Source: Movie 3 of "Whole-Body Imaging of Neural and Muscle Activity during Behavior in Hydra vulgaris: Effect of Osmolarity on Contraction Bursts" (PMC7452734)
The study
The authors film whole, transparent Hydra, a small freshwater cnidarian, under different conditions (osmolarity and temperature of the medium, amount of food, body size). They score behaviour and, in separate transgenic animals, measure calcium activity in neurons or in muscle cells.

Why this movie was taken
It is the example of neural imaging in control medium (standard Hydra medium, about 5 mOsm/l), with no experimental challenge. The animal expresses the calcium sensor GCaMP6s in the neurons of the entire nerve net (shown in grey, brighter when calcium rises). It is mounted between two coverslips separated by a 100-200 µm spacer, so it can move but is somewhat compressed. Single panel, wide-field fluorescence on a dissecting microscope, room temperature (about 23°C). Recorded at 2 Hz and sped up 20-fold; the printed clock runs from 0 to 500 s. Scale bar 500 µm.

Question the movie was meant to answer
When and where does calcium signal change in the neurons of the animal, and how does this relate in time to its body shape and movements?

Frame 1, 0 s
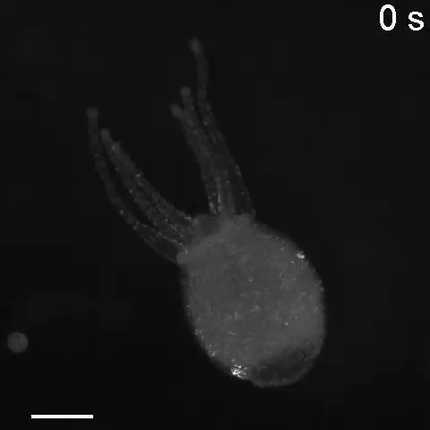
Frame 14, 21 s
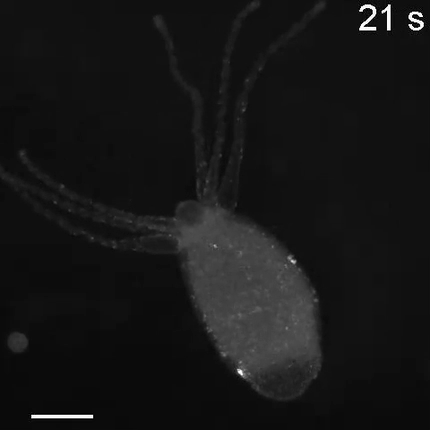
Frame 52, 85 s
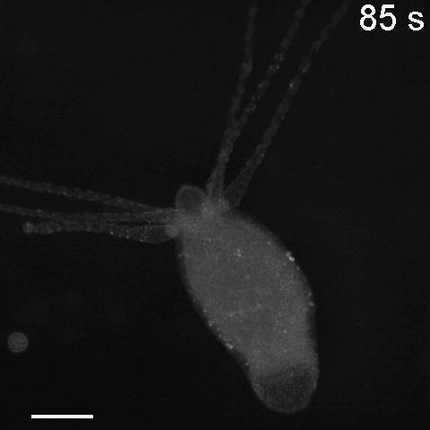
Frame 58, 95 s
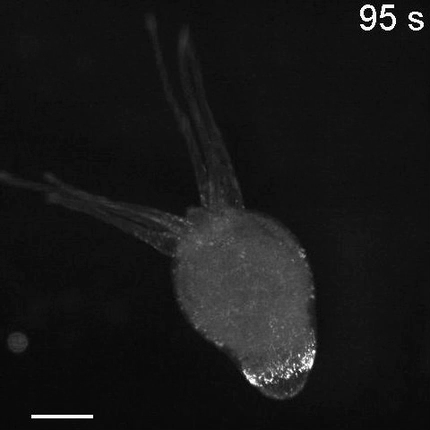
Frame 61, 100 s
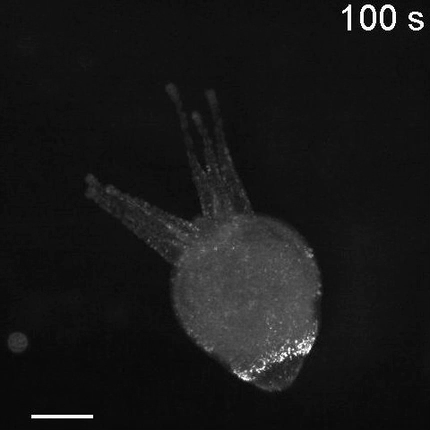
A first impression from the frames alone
A flank neuron pair has a slow brightness cycle roughly opposite to the contraction bursts. Frames: the pair is bright at 0-28 s, weaker by 85 s and dim through the first burst (95-113 s). It returns near 143 s and stays bright to about 228 s, is weaker again at 285-313 s, is strong from 341 to about 441 s, and is dim at 470-500 s. So it is bright late in a burst and early in extension, and fades before the next onset. Body shape alone does not fit: in a compact trunk the pair is dim at 113 s but visible again by 143 s, and bright in the short trunk at 0 s. The notes called this high resting fluorescence. Inference: these cells could belong to a population active in the opposite phase to CB neurons, or be inhibited before bursts and released as they end. Rolling of the flank or focus drift is the main rival, since the cells lie at the edge of the body.

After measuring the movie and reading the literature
Two flank cells brighten slowly, not every cycle
In one living Hydra, two touching spots on the upper flank brightened together for a minute or more on two occasions while neighbouring spots did not, but after one of the three contraction bursts that could be followed they did not, so a link to the contraction rhythm is not shown.

Hydra alternates between contraction bursts, when a ring of contraction-burst (CB) neurons above the foot flashes, and slow elongation. The first reader proposed that two bright flank cells run opposite to this cycle.

The tests that would decide this could not be run: a second colour, a volume, other animals or more cycles. Movie 2 images muscle and Movie 1 free behaviour.

The brightening itself is real. I tracked the pair in all 301 frames. Two large events occur: one already rising at 0 s and half gone by 67 s, the other rising from about 333 s and half gone by 432 s. Flux is two to three times the trough, with clipped pixels, so this is a minimum. Measured separately, both cells take part in both events (r=0.93).

Rolling or focus at the rim is the main artefact. At matched trunk shape and edge distance the pair is twice as bright at 350-440 s as at 150-290 s, without overlap. Spot width is equal in the events and the gap, and nearby rim spots stay flat. Against me, a six-term geometric fit takes 58% of the variance, and spots are wider during bursts and sharpen as the trunk relaxes, so the start of a rise may be partly optical. I infer local calcium rises; cell type is unknown, since nematocytes and gland cells may carry the reporter.

The proposed cycle fails on its count. Only two of three elongations carry an event; at 150-290 s the pair stays near its floor, contrary to 'bright to 228 s'. A rise late in the burst occurs in two of two complete bursts for the lower cell but in only one of two for the upper. There is also a small bump at the onset of the third burst, where an opposite-phase cell should be silent. The anticorrelation with the ring (-0.44) beats every shift, but only about a dozen shifts are independent. Two other upper-trunk spots follow other schedules. One pair is not a population, and inhibition was not tested.

The source paper analyses whole-body pulses. All its figures were opened; Fig. 3A shows the pair faint in the CB row and bright in the RP1 row, without comment. The nearest paper, PMC8324302, reports slow oral neurons after touch and 'unspecified' neurons outside the known networks. What is left as new is the time course of one spontaneous pair.

Verdict: local slow rises in two adjacent cells are well supported; an opposite-phase population is not.

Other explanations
(1) Rolling, reshaping or focus at the rim as main cause: about 0.2. For: 58% six-term fit, small edge-distance shift, wider spots during bursts. Against: matched frames, flat rim spots, equal width in events and gap, one-cell bump. (2) Opposite-phase population, or cells inhibited before bursts and released at their end: 0.1. For: lower cell rises late in 2 of 2 complete bursts; pair faded before 2 of 2 onsets that followed an event. Against: no sustained event in 1 of 3 elongations; upper cell rises late in only 1 of 2 bursts; bump at burst 3 onset; fading starts about 50 s before the 478 s onset and about 30 s before 90 s; only 1 pair counted; 2 other upper-trunk spots have other schedules (r -0.21 and 0.29; less secure tracks). Inhibition was not tested. (3) Non-neuronal cells (nematocytes, gland cells of the same lineage): about 0.3 as identity, compatible with the best explanation; PMC10907378 says these types could carry the reporter, PMC8528277 calls nematocyte-type label constant. Not resolvable at this resolution. (4) Illumination, bleaching, encoding: below 0.03; trunk median stable, grain changes do not match the rises.

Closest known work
Nearest: PMC8324302 (opened, passages): single-neuron calcium traces; oral 'mechanically responsive' neurons with slow responses about 10 s after touch, and 'unspecified' neurons matching no known network. Same: slow oral-side activity outside CB and RP. Differs: MR cells follow touch and show no activity associated with spontaneous contractions; here no stimulus. Left as new: only the time course of one spontaneous pair, with a possible late-burst start. PMC8528277 (opened, passages): CB, RP1, RP2 by tracking; small ensembles seen by eye; stable cells attributed to nematocytes. PMC10907378 (opened, passages): dual-colour tracking; removes slow baseline (critical period 100 frames). PMC10942621 (opened, passages): anatomy and the three circuits. Dupre and Yuste 2017: tried under a recalled id, not available, unchecked.

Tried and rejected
Body shape or rim position as full cause; defocus between events and gap; common flank change; one shared slow population (2 front spots). Discarded as faulty: the 'nbrIn' and early 'nbrEdge' tracks that jumped onto the pair; the flow-advected survey, which loses the pair (its site 6 resembles event 2 and is probably leakage, not proven); the first two-cell pairing (r=-0.15). In a check the track slips briefly near 13 s and 290 s, seen as downward spikes. The circular-shift test is underpowered.

